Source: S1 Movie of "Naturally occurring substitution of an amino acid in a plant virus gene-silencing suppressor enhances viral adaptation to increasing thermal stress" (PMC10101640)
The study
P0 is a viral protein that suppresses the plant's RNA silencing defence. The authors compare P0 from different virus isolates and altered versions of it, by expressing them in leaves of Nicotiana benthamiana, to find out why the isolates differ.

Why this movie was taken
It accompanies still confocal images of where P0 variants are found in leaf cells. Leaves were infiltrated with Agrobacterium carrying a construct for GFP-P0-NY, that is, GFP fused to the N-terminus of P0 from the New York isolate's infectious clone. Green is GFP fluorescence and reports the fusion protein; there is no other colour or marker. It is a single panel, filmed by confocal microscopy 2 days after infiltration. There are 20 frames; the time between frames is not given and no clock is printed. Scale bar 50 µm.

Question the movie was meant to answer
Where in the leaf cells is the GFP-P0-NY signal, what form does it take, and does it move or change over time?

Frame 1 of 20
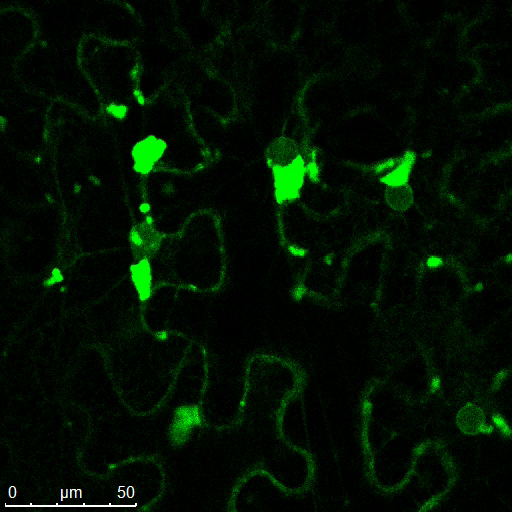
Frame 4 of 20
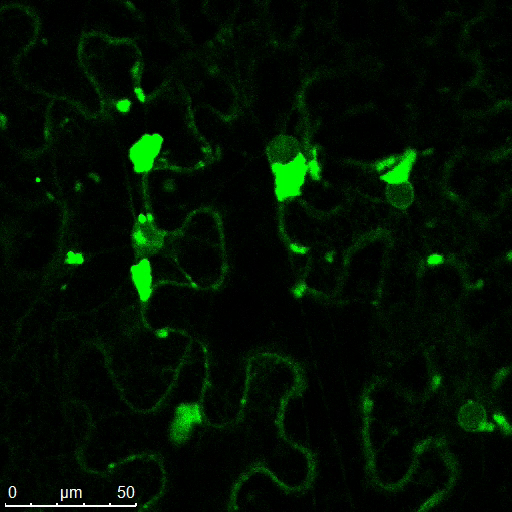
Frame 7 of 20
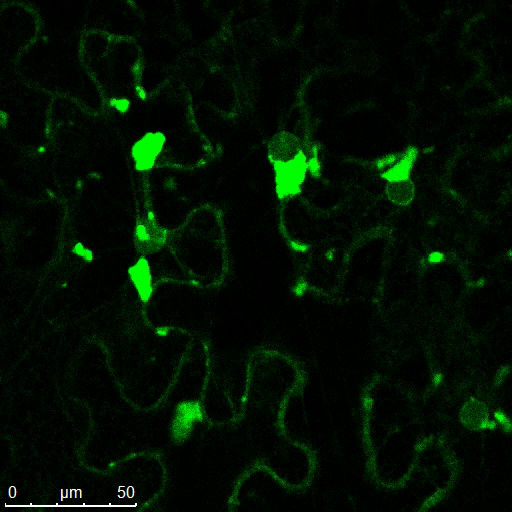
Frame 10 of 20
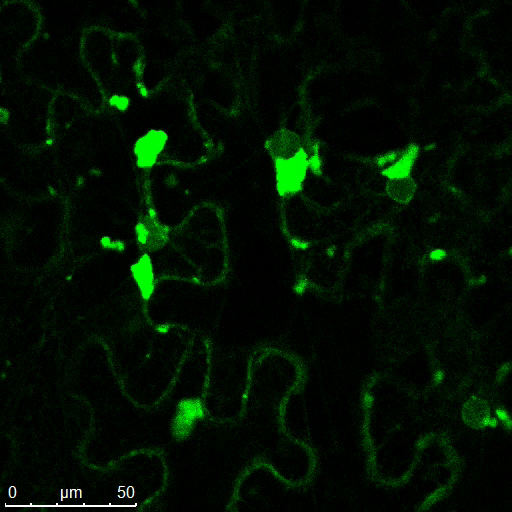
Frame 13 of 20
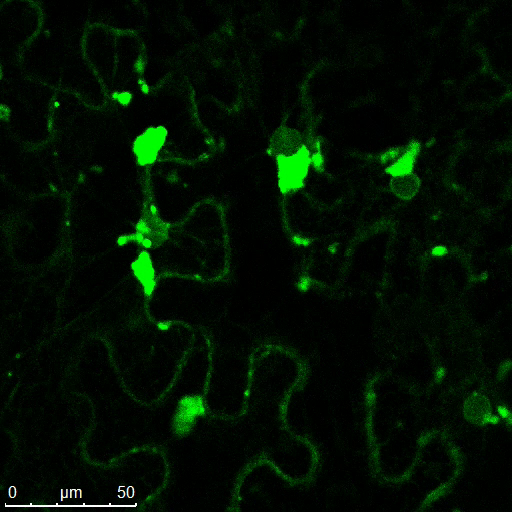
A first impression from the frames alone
One small P0-NY body passes two bodies without sticking, then is retained by a large mass whose joint outline becomes smoother. Seen: a round body approaches from the strand, pauses beside one body, leaves it, overlaps a stationary patch on the nucleus (about frames 6-10), emerges still round (11-14), touches the mass by 15 and stays to 20. The constriction is clear at 15-16 and mostly gone by 17-19. Inference: capture may depend on the target, so masses may differ from small bodies in surface, tethering or local crowding. This would be a route for growth by delivery of preformed bodies rather than by adding soluble protein. Caveats: one event, saturated signal, possible overlap in depth, and a faint shoulder again at frame 20.

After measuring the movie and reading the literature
A small viral-protein clump docks onto a large one
In one leaf cell, a single clump of a viral protein about 3 micrometres across slid past the nucleus and joined a much larger clump, which grew by about the small clump's own area for the last six frames, but this one event does not show that large clumps hold on better than small ones.

What could not be tested comes first: there is no z-stack, no second movie, no unsaturated signal and no frame interval. Depth is therefore only argued from area, and mixing, permanence and the cause of movement are untested. Everything below rests on one docking in one cell.

Cereal yellow dwarf virus P0, tagged with GFP, gathers in bright bodies in leaf cells; the largest sit near nuclei and small ones travel along cytoplasmic strands. After removing drift, one body about 3 µm across touches a fixed bead in frames 2-5 and leaves it, merges in outline with a patch on the nucleus in frames 6-10, reappears at the same size, and joins the large mass in frames 15-20.

The mass gains 46 px; the free body measured 46-52 px. The +48 px step at frame 15 is the largest one-frame rise among five objects followed, and three other large masses show no matching step. Against this, the mass had already crept up by about 18 px earlier. The neck closes by frame 17 at three thresholds, and the concavity of the outline returns almost to its earlier value.

Area is the useful check on depth. When bodies pass over one another, area disappears: patch plus body fall from about 140 to 113 px, and a two-lobed body elsewhere shrinks from 162 to 108 px, looks single, then reopens to 174 px. At docking the area is kept, so lying side by side and adhering is the likeliest reading. Smoothing alone proves little. After contact the cap slides about 5 px relative to the base while the whole mass tilts, a tilt that began before contact. Rolling into a shoulder and fusion cannot be separated, because the signal is saturated.

The wider inference, that large masses capture what small bodies release, is not supported. The large mass held 1 of 1 arrivals and one bead let go 1 of 1, but the pass over the patch was partly overlap, and 1 of 1 chain of small bodies stayed at the nuclear edge for nine frames without the large mass.

The paper captions the movie as trafficking of perinuclear inclusion bodies and likens them to aggresomes; in the passages and figures opened I found no docking described or plotted. Growth of a large perinuclear inclusion from small moving ones is already proposed for cauliflower mosaic virus P6, and recruitment into aggresomes has been tested with two colours in human cells. What is new is one measured example for a polerovirus P0.

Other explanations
(a) Body at another depth, only overlapping: about 8%. Against: overlap should hide area, yet the gain stays about 46 px in six frames. For: no z-stack.
(b) Body merely parked or pressed against the mass and would leave later: about 22%. For: only six frames after contact; the same body paused at a bead in frames 2-5 and left; the cap slides relative to the base after contact. Against: neck closes at three thresholds.
(c) Within adhesion, fusion or rolling into the shoulder: cannot be told apart. For fusion: hull deficit 133 to 68 px in three frames. For rolling: cap shift of about 5 px left, tilt 9.8 to 18.9 degrees; shoulder in frame 20; the chain on the left stays beaded throughout; the upper-left body shows that a smooth outline can reverse.
(d) Large masses capture selectively: about 7%. For: one bead contact did not hold the body. Against: the chain retained at the nuclear edge/patch, and one trial per target.

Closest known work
Nearest: PMC5670102 (CaMV P6 review; passages opened). GFP-tagged P6 forms small foci moving on actin and large, mainly stationary foci on microtubules; small inclusions are proposed to meet, fuse and end as one large perinuclear body by an aggresome-like route. Same: plant viral silencing suppressor, motile small bodies, growth by joining. Left as new: one watched docking with measured area, for a polerovirus P0.
PMC6322900 (polyglutamine aggresomes, human cells; passages opened): aggresomes grow by recruiting cytosolic clusters; two-colour labels show material mixing into early aggresomes but staying distinct on late ones. Direct test of the mixing question left open here.
PMC10473198 (CaMV P6; passages opened): foci become fewer, larger and more irregular, read as fusion.
PMC4419519 (TYLCV V2:GFP; passages opened): larger aggregates need intact actin and microtubules.
PMC5734791 (CaMV TAV; passages opened): coalescence of small bodies into large ones depends on an N-terminal motif.
PMC6593998 (Brassica yellows virus P0; keyword passages only): nothing returned on inclusions moving or merging.
PMC2633818 (Harries 2009): tried, not in the open collection; known only through the review.

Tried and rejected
Drift, spliced frames and bleaching as causes: rejected. Overlap in depth at docking: disfavoured, not excluded, by area kept against two overlaps that lose area. General gain or focus change at frame 15: disfavoured, three other large masses show no matching step. Mixing from intensity: impossible, saturated. Withdrawn: my earlier statement that body and mass move as one after contact; when measured, the cap slides about 5 px relative to the base. Withdrawn: reading outline smoothing as evidence for fusion by itself. Not given: speeds, because no frame interval. Unresolved: whether the left chain touches the nuclear patch (separate at threshold 180, joined at 120).

